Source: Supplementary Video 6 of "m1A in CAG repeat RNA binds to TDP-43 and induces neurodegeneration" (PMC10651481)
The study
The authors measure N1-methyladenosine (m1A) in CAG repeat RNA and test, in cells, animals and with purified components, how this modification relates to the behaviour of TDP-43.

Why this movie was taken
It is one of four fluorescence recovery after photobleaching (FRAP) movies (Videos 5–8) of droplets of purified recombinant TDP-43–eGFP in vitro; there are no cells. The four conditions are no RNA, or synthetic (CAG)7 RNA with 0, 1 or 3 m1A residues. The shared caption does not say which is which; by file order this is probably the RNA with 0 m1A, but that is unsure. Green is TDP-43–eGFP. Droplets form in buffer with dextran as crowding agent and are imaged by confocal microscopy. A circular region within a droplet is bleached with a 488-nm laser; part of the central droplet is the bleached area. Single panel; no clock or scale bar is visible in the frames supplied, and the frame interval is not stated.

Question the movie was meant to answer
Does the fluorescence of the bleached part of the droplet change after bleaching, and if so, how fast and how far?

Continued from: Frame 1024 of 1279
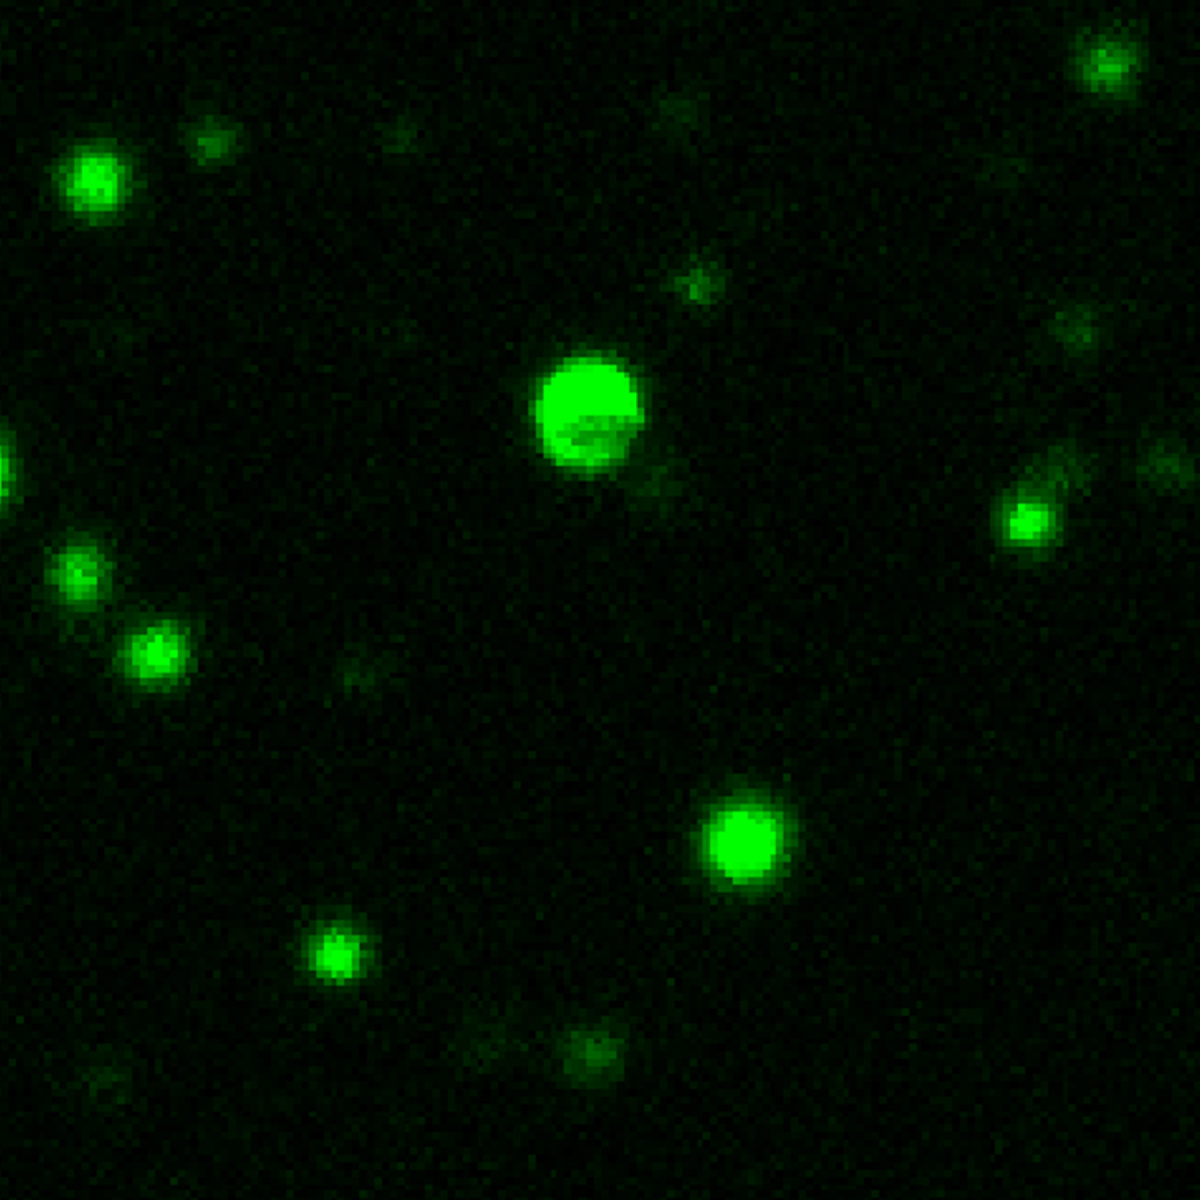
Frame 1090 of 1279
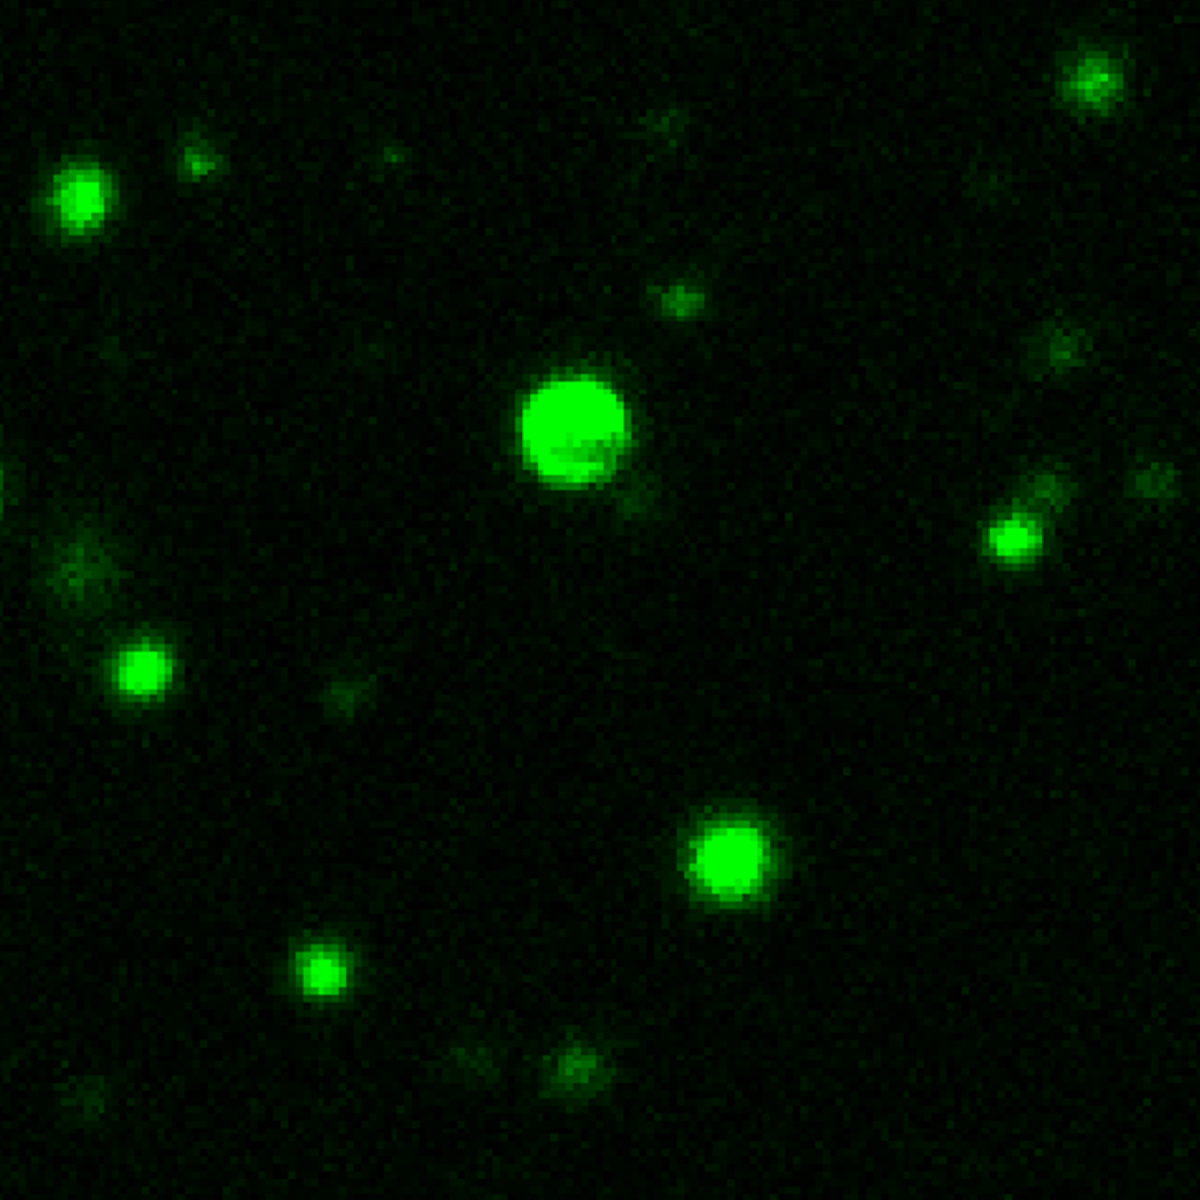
TDP-43 has replaced more of the bleached protein in the central droplet, so the possible plateau raised at frame 1024 now looks less likely. The dim band that crossed much of the droplet has shrunk to a small, shallow wedge near the flank away from the wandering droplet, while the opposite flank and lower edge now nearly match the unbleached half on this display. The largest reference droplet keeps about the same size and brightness, which argues against a general signal rise.

The remnant sits on the side that has been darkest for much of the movie, so it probably records where bleaching was deepest or replacement slowest. Continued filling favours slow remixing in a very viscous, or slowly rearranging, droplet over a large permanently fixed fraction. Because the bright half is at the display ceiling, and parts of the bleached side now reach it too, filled areas may look more fully recovered than they are.

The wandering droplet becomes faint and diffuse, probably by floating out of focus rather than dissolving.

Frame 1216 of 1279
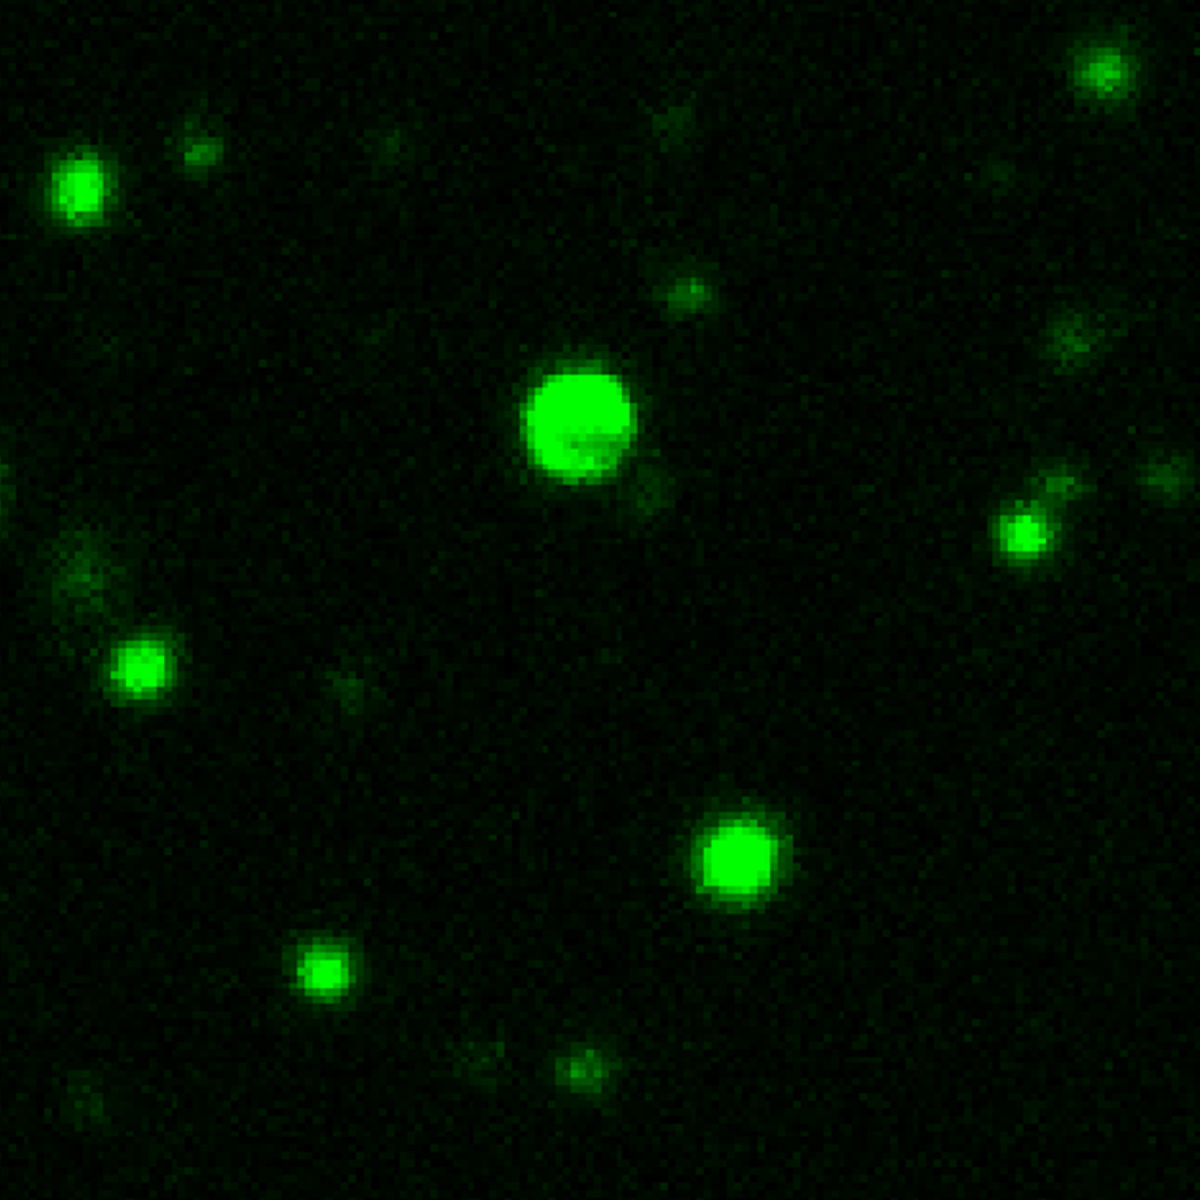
TDP-43 makes little clear net exchange in the central droplet over this interval. A shallow, dim remnant is still left near one flank, and changes in its depth and outline are no larger than pixel flicker. The largest reference droplet keeps its size and brightness, so there is no sign that general fading is hiding a gain. A slowdown alone does not show an immobile fraction: recovery in a uniformly viscous droplet also slows as the difference in fluorescence shrinks, and about a quarter of the bleached part is now at the display ceiling, where further gain cannot show.

The remnant is as far from the bright half as the darkest point was just after bleaching, but it lies nearer one flank. Diffusion from the bright half alone should have pushed the darkest point away toward the lower edge, so some supply probably came from elsewhere, such as the dilute phase or protein above and below the focal plane. The bright half's outer margin, which is below the display ceiling, shows no sustained dimming since the start, as would be expected if that half had paid for the recovery; focus could mask a small loss.

The wandering droplet persists as a broad, faint spot, which supports defocus over dissolution.

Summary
TDP-43–eGFP forms dense, round droplets, probably through many weak protein contacts, with crowding favouring condensation. Bleaching marks the molecules in one part of a droplet, so returning signal reports the arrival of unbleached molecules. At frame 1 the lower part of the central droplet is dark, with a dim rim, one flank already brighter than the other, and a sharp border with the bright half. Through frame 130 little changes, so molecules hardly exchange at first. From about frame 193 the bleached part brightens slowly, core and rim together, and the rise is clear by frames 322 and 640. It is flat from about 769 to 898, then resumes to frame 1090 and levels off, leaving a shallow remnant at frame 1216. The droplet stays round and the reference droplets change by only a few per cent. Slow remixing of a very viscous or slowly rearranging condensate fits best, although a small, long-lived fraction could remain. In other work, full-length TDP-43 has often given assemblies with weak or no recovery [PMC11245819], so this droplet is comparatively mobile. Times are frame numbers because the interval is unknown; the file holds 20 successive images, each repeated for about 64 frames.

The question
Yes, the bleached part recovers: slowly, and far but not demonstrably completely. Its mean rises from about 28% of the display ceiling at frame 1 to 36% at 322, 53% at 640, 71% at 961 and about 83% from 1090 to 1216. Half of this displayed rise is reached between frames 706 and 769. The rise is not fastest at the start, as simple diffusion at even sampling would predict, but uneven spacing between images or display scaling could produce that shape. The movie therefore establishes clear exchange and the order of events, but gives no half-time in seconds. It gives no reliable recovered fraction either, because the bright half is at the ceiling throughout and about a quarter of the bleached part reaches it by the end, so the final plateau may be partly a display limit. One droplet of uncertain RNA condition also cannot show what CAG RNA or m1A does.

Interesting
1. The bleached part fills throughout rather than from its edge inward, and its darkest point shifts toward one flank without moving away from the bright half. The unsaturated margin of the bright half shows no sustained dimming. In half-bleached liquid droplets with a barrier at the surface, the unbleached half loses signal as the two halves mix [PMC9758202]. In companion Video 5, where the display is hardly saturated, the unbleached half also brightens, more than its reference droplets do. Supply from the dilute phase or from other focal planes may therefore matter here; confidence is moderate for the pattern and low for the route. Compare whole-droplet with half-droplet bleaching, using unsaturated three-dimensional imaging.

2. A wandering droplet comes almost against its neighbour around frame 640, their edges overlap at frame 898, and they are apart by frame 961 without visible fusion. Slow fusion or a surface barrier is possible, but so is a difference in height. Confidence that they resisted fusion is low. Bring droplets together with optical tweezers and time their rounding.

3. The central droplet looks about a tenth wider late in the movie, while the largest reference droplet barely changes. It could be taking up protein or flattening on the glass, but focus, brightening beyond the display ceiling or the refilled rim could explain this. Confidence is low. Measure volumes from z-stacks, with an unbleached control.

